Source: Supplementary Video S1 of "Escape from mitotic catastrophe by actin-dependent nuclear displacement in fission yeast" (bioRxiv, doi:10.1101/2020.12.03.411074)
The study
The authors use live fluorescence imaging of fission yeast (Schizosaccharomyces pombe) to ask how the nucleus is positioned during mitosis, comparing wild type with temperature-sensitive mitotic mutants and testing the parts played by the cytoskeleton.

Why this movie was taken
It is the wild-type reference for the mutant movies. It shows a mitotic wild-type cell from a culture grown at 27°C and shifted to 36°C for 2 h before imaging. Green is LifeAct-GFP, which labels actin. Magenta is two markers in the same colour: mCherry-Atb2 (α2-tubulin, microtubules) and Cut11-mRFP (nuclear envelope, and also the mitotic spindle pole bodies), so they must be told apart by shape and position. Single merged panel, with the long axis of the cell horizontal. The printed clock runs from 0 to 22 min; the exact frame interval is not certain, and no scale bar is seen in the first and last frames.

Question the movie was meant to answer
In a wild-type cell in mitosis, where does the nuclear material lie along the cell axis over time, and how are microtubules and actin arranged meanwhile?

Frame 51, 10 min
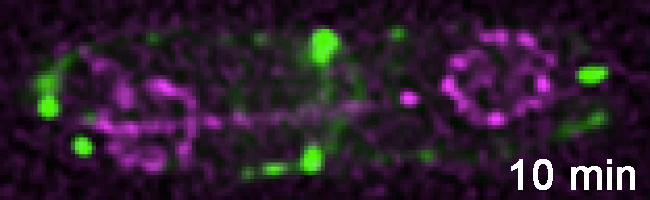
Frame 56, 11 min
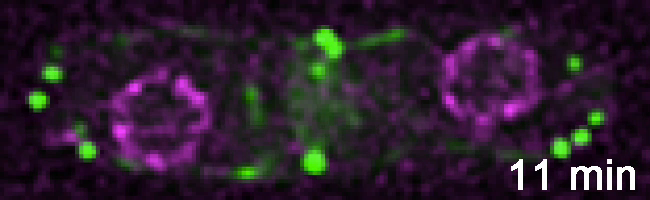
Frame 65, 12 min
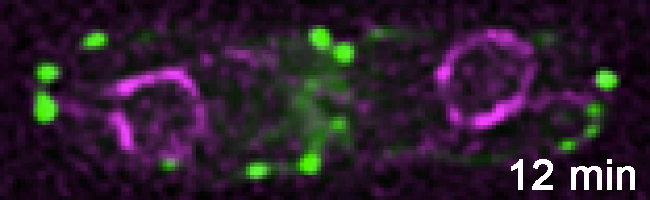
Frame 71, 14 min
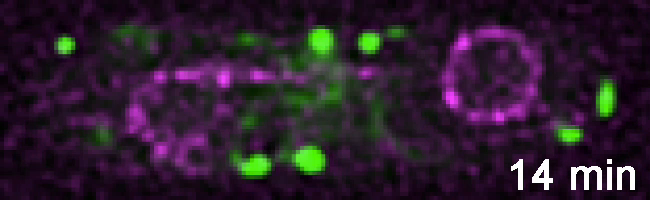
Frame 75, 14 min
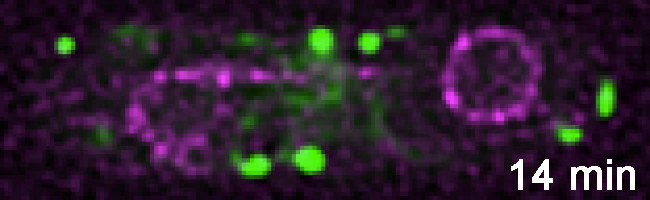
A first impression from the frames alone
Off-ring actin lies diagonally across the division site, matching the diagonal offset of the nuclei. Seen: at 11, 12, 14, 15, 16 and 18 min, extra LifeAct spots or streaks lie on one cortex toward one daughter and on the opposite cortex toward the other. Each lies on the cortical side toward which that half's nucleus is displaced. The 17 min arrangement fits less well, and by 20 min the small satellite spots lie on the other diagonal. Inference: nuclear proximity, a spindle-tilt cue or cell geometry may bias where actin or endocytosis gathers near the ring. Chance in one cell, or one optical slice through a circumferential distribution, could also produce it.

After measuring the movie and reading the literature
Actin beside the division ring, diagonal in one cell
In one dividing yeast cell the extra actin beside the division ring lay on the same diagonal as the two nuclei for about ten minutes, but most of it was one long-lasting actin spot, the pattern broke while the nuclei stayed put, and four mutant cells showed no such link, so a link to the nuclei is unproven.

The test that would decide this claim cannot be run: there is one wild-type cell, one focal view and no experiment that moves the nuclei. The test that could be run, in four cut7 mutant cells, came out against it. Flank actin lay on the side of the nuclear offset in 126 of 289 half-cell time points, slightly under half. Nearly the same measurement applied to this cell gives 16 of 16 at 9-18 min, so it can detect the pattern. The mutants have monopolar spindles, so they test nuclear proximity and not a bipolar-spindle cue.

What is seen: the spindle is tilted, leaving the left daughter nucleus low and the right one high by about half a micrometre. For nine one-minute time points the lower-left and upper-right cortex hold 89% of the actin 28-110 px from the ring, 77-99% across settings. The left side fits in 9/9 minutes at every setting. The right fits in 8/9, but only in 3-4/9 when just the brightest pixels count.

The lower-left signal is not a run of fresh events. It is one near-stationary focus about 1.4 um from the ring, present from 9 to 19 min, at times bridged to the ring, and it makes 98% of the lower-left actin. The upper-right member is intermittent spots and streaks. The match is nearer two events than nine.

Timing also speaks against a nuclear cue. The tilt is visible from 2 min, the actin diagonal from about 9. At 20-21 min both halves flip while the nuclei stay.

Two results lean the other way. In the mutants a single half is often one-sided for nine minutes (51 of 288 overlapping windows), but none of 144 windows is diagonal on both sides as here. Over 8-22 min the two flanks also co-vary (r 0.61), though only 0.20 at 9-18 min. Chance or shared cell geometry is therefore the best bet, not proven.

The source paper shows this cell in Fig 1C with the off-ring spots unmarked; Figs 2, 3, S1 and S2 were also viewed, and no side preference was found. The nearest paper opened, PMC4833314, already places endocytic patches in a broad band around the ring, within about 2 um of the plane during constriction. That covers where and when this actin appears. What remains is a one-cell coincidence of sides and one long-lived focus of unknown type: patch site or ring-attached cable is inference. Nothing here should be extended beyond this cell.

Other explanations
1. Nuclear proximity or a spindle-tilt cue biases the cortex (about 6%). For: sides match at 9-19 min in this cell, and 0 of 144 mutant windows look alike. Against: about 7 min delay after the tilt, flip without nuclear movement, no coupling in 4 mutants. With monopolar spindles and one nucleus, the mutants test proximity only and not a bipolar-spindle cue.

2. Shared geometry: a skewed ring or bent cell biases both nuclei and actin (about 13%). For: ring feet skewed by about 11 px, the two ends have different mid-lines. Against: the diagonal survives measuring from each foot; it fails at 21-22 min while the skew persists. Whole-cell bend was not tested.

3. The actin moves the nuclei off axis (about 1%). Against: nuclei/spindle were tilted before the focus formed. The paper's CK-666 data concern axial position and only show patches are not needed for that (Fig S2).

4. Imaging artefact (about 5%). Repeated frames inflate the count but the spots are in distinct images. Slice or projection depth was not found, so the real angular position is unknown.

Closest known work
PMC4833314 (opened; passages only): S. pombe endocytic (Fim1) patches assemble in a broad band around the maturing ring, and during constriction emerge from cortex within about 2 um of the plane. Same: place and stage of off-ring actin. Differs: pooled Fim1 sites over cells; no nuclear-offset comparison in the passages read. Left as new here: only the one-cell diagonal and the roughly 11-min persistence of one focus, neither established as general.

PMC7814194 (opened; passages): published version of the source, describing the same wild-type movie; no flank-side analysis found. Its model has cables incorporated into the ring, a possible identity for the bridged focus.

PMC4425460 (not opened, abstract only): nucleus-derived Mid1 cue for ring position; a lead only.

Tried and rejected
Ring skew as sole cause: rejected. Repeated frames: real, leaving nine time points. Nine independent matches: rejected, 98% of the lower-left signal is one focus. Fixed flank foci as unique to this cell: not claimed; S3 has runs of 9 min (top, dx +38) and 6 min (bottom, -49), S10 6 min (bottom, -60), against 7 min here with the strict +/-10 px rule; S9 runs not compared (half-minute sampling, stronger gain). Two halves tracking each other minute by minute: r = 0.20 at 9-18 min (0.61 over 8-22 min, driven by the joint flip); with few independent events neither is used as proof, though 0.61 leans towards coordinated flanks. Myosin-containing ectopic strand: untestable without a myosin marker.

